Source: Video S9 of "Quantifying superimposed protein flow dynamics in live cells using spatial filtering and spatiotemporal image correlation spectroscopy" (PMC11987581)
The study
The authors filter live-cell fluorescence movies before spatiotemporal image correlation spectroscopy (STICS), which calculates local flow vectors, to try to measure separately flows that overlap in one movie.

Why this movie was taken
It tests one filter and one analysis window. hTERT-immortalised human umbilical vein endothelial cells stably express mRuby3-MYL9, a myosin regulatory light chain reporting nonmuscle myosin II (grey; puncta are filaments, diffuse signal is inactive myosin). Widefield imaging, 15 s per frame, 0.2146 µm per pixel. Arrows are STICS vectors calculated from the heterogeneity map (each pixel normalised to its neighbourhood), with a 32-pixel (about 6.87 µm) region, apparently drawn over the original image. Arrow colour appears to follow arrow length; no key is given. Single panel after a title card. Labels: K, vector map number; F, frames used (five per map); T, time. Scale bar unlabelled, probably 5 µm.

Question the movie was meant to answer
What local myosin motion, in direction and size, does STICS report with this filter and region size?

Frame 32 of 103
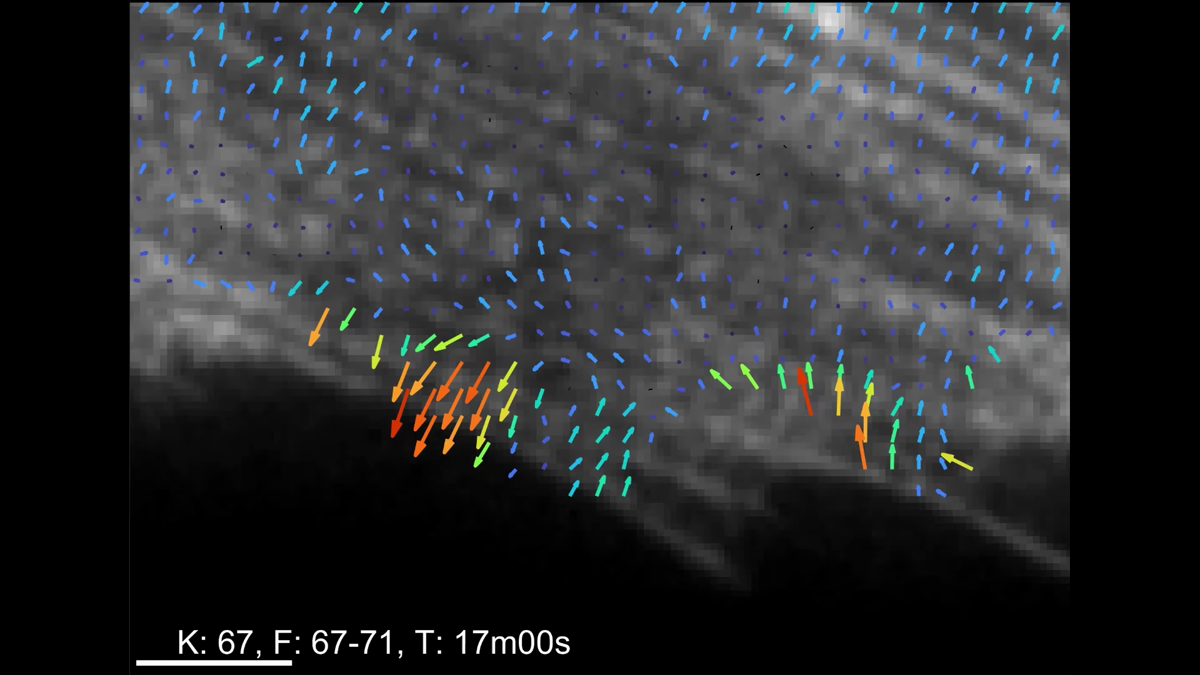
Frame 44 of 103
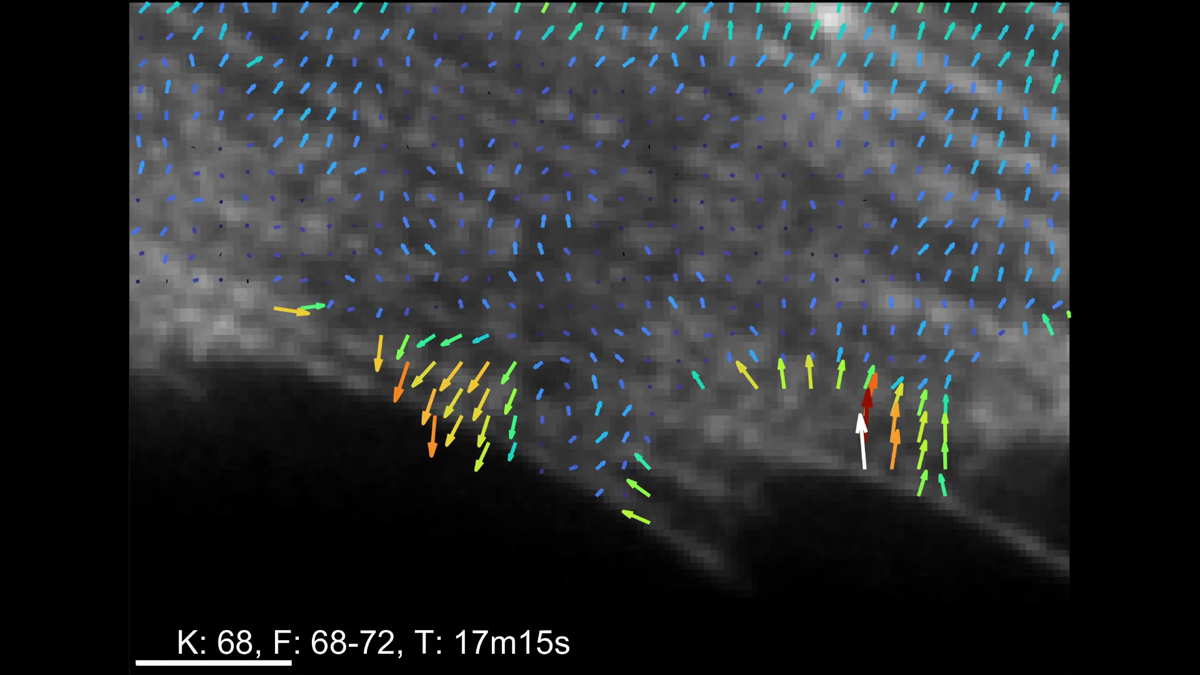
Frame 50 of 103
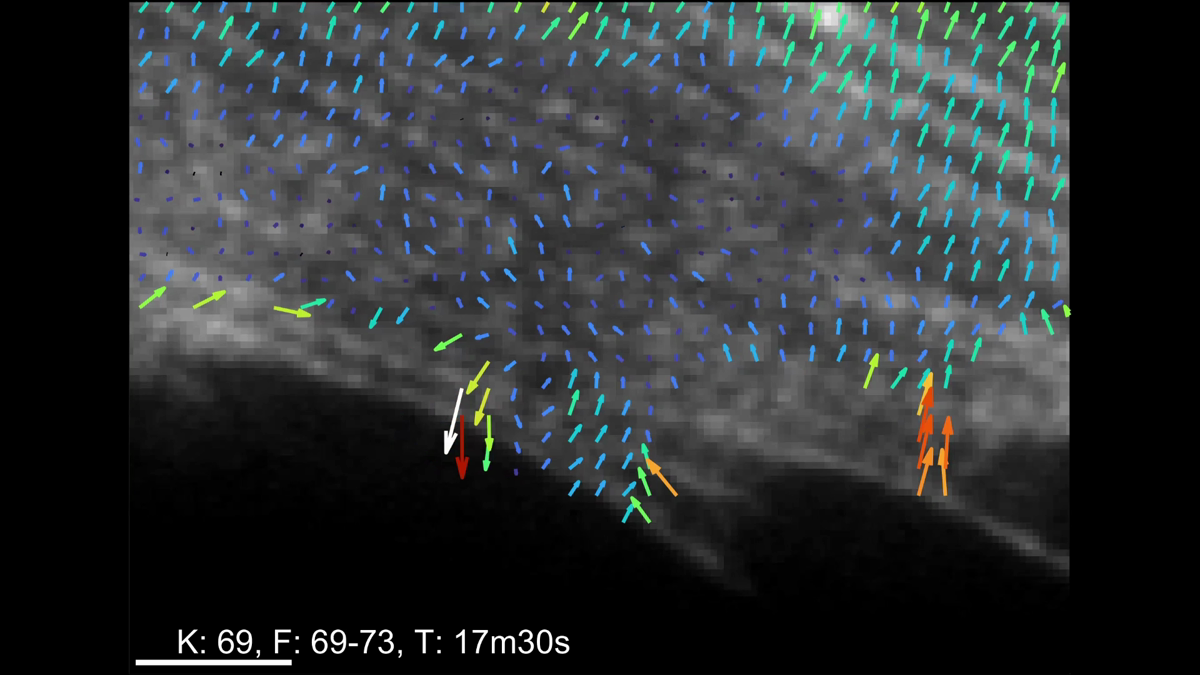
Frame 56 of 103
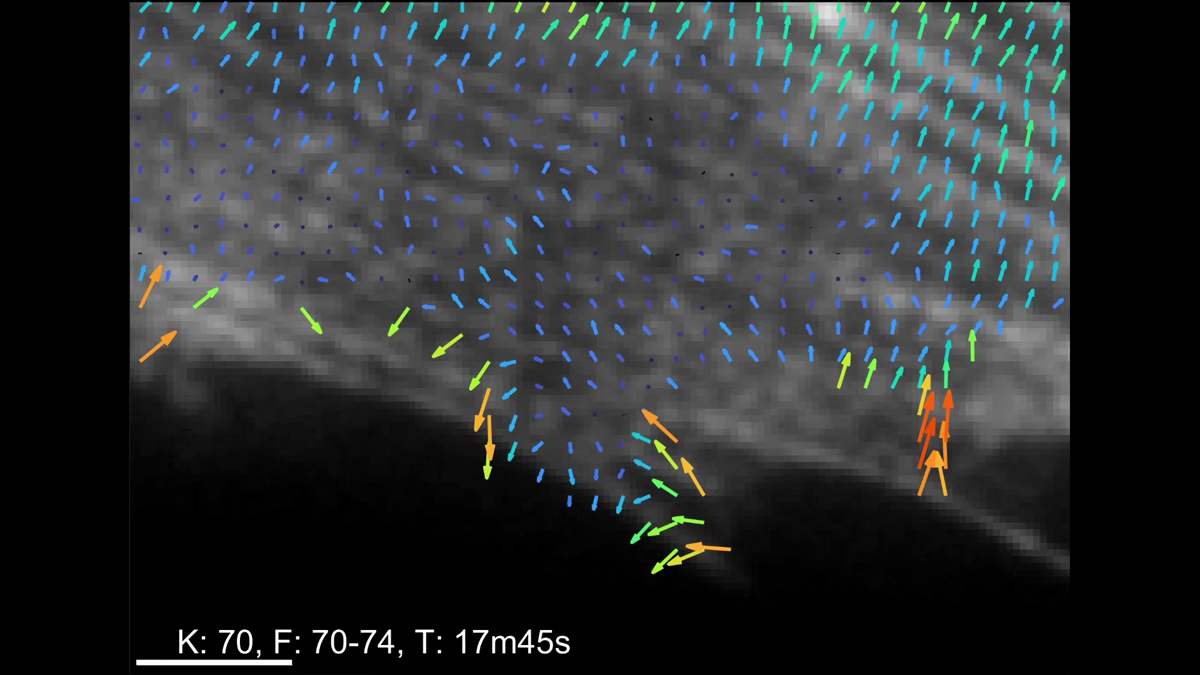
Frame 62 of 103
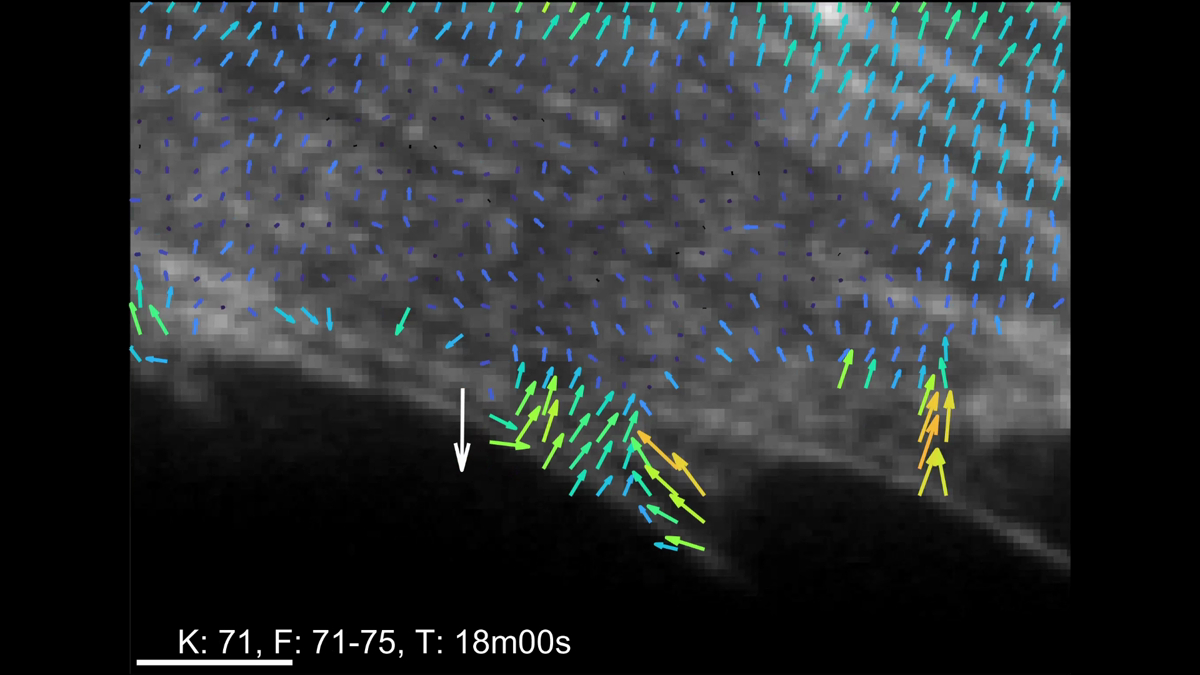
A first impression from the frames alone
Edge myosin keeps sliding along the margin after the interior network stalls. The notes record myosin at the edge sliding about 0.8 µm along the margin, away from the tapered strand. It still moves at roughly 0.2 to 0.3 µm per minute when bundles and centre are nearly still. Stage drift cannot move one part of a field past another, so a narrow cortical band probably slips relative to the bundle network. Myosin flow is usually described as inward from the edge, so a sustained tangential flow is less expected. Possible causes are a tension gradient along the edge, cortex feeding the spreading fringe, or successive assembly of filaments that mimics transport.

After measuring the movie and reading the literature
Edge myosin slides along the cell margin
In one endothelial cell, myosin spots within about 3 µm of the edge moved roughly 0.6 to 0.9 µm along it in 2.5 minutes relative to the cell interior; the paper already shows such right-to-left spot movement in the same strip.

What could not be tested comes first: one cell, 2.5 minutes, no second myosin cell, no actin or adhesion marker, no inhibitor, and no arrow-free raw movie. The cause is therefore untested.

What is seen is clear. The movie holds eleven distinct images, 15 s apart. I rebuilt them at raw pixel size with arrows masked, filling gaps from s009, which carries the same images. Between K67 and K77 the centre and the upper-right bundles moved straight up by 0.35-0.39 µm. Puncta 1.5-3.5 µm inside the left margin also moved 0.64-0.69 µm to the left, away from the tapered strand. The sideways motion falls to about 0.2 µm at 3.5-7 µm depth and nearly vanishes by 7-9 µm.

Relative to the core, the left margin slid at 0.32, 0.31 and 0.33 µm/min in successive windows. Followed in 30 s steps, all ten margin windows moved the same way at every step, against -0.28 to +0.30 µm in ten interior windows. All 11 long left-margin tracks agree. Imposed shifts were recovered with the real masks.

Some measurements went the other way. Direct matching across 2.5 minutes reversed sign in two of six small left windows, and the outermost band failed; short steps suggest aliasing between puncta. A one-dimensional bay estimate was near zero. The margin also moved slightly outward relative to the core. Images after K77 are too masked to show whether sliding lasts.

The interpretation needs trimming. The 'stalling interior' is a fading upward translation of nearly the same size everywhere, 0.28 to 0.08 µm/min, which could be residual drift or whole-cell motion. There is no narrow slipping band: motion decays gradually with depth.

The best reading is ordinary: myosin filaments carried along contracting bundles near the margin. The paper says puncta move modestly right to left along bundles, opposite to an intensity wave. Its boxed strip lies just inside this margin, and Fig. 4F shows the leftward shift. Fig. 2 adds only still images. What remains beyond the paper is the comparison with the interior and the depth profile. Arc flow toward the cell centre (PMC4714978) is related but concerns motion of whole bundles. The paper's vector scale of about 0.1 µm/min is lower than the rate here, an untested discrepancy.

The raw Video S3 would settle persistence; cutting a strand or inhibiting ROCK would test tension.

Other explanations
1. Drift or registration residue: explains the common upward motion, not the difference of 0.6 µm or more between margin and interior; interior null windows stay within 0.30 µm. Excluded as the whole cause.
2. Arrow-overlay or mask artefact: imposed and zero shifts are recovered. About 3%.
3. Barber-pole or aliasing illusion in elongated, roughly periodic texture: margin texture is anisotropic and aliasing did occur. Tracks and 30 s steps still agree. About 10%.
4. Sequential assembly imitating transport: the paper's intensity wave runs the opposite way and tracks last 7 frames or more. Filament turnover was not measured. About 5%.
5. Outline change (strand or bay retraction) passively pulling the margin: the bay edge does retract. Not separable from contraction here; about 20% as a contributor.

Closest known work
Nearest, PMC11987581 (source; opened, Section 2.4 onward plus searched passages): same cell, strip and direction. New here: only the margin-minus-interior difference, its depth profile and its steadiness over 2.5 min.
PMC4714978 (opened, searched passages): arcs parallel to the leading edge flow toward the cell centre and fuse in U2OS cells; photoactivated actin flows centripetally along dorsal fibres. Same: actomyosin flow with contraction. Differs: no along-edge myosin shear against the interior in the passages returned.
PMC3718327 (opened; only introductory passages returned): review of stress-fibre subtypes; nothing on along-edge sliding seen.
PMC7877910, PMC7109629 (listings only): cortical stress fibres and arcs.
Five searches found no closer match.

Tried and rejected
Full-field vectors confirm the pattern but blur depth, so depth bands were used. The 1D bay estimate near zero was set aside because 2D windows and tracks disagree with it. Direct K67-K77 matches in the two leftmost windows (reversed) and the outermost-band K67-K77 fit (r 0.42) were set aside as aliases after chained short steps gave the other sign. K78-K83 (over half masked) was tried and is inconclusive. Drawn arrows were not used as evidence; with this 32 px window they reverse at the margin between neighbouring maps. Folders other10-12 were found unopened in the sandbox; only file listings were seen, no images were read, and s012 was later opened through the tool.

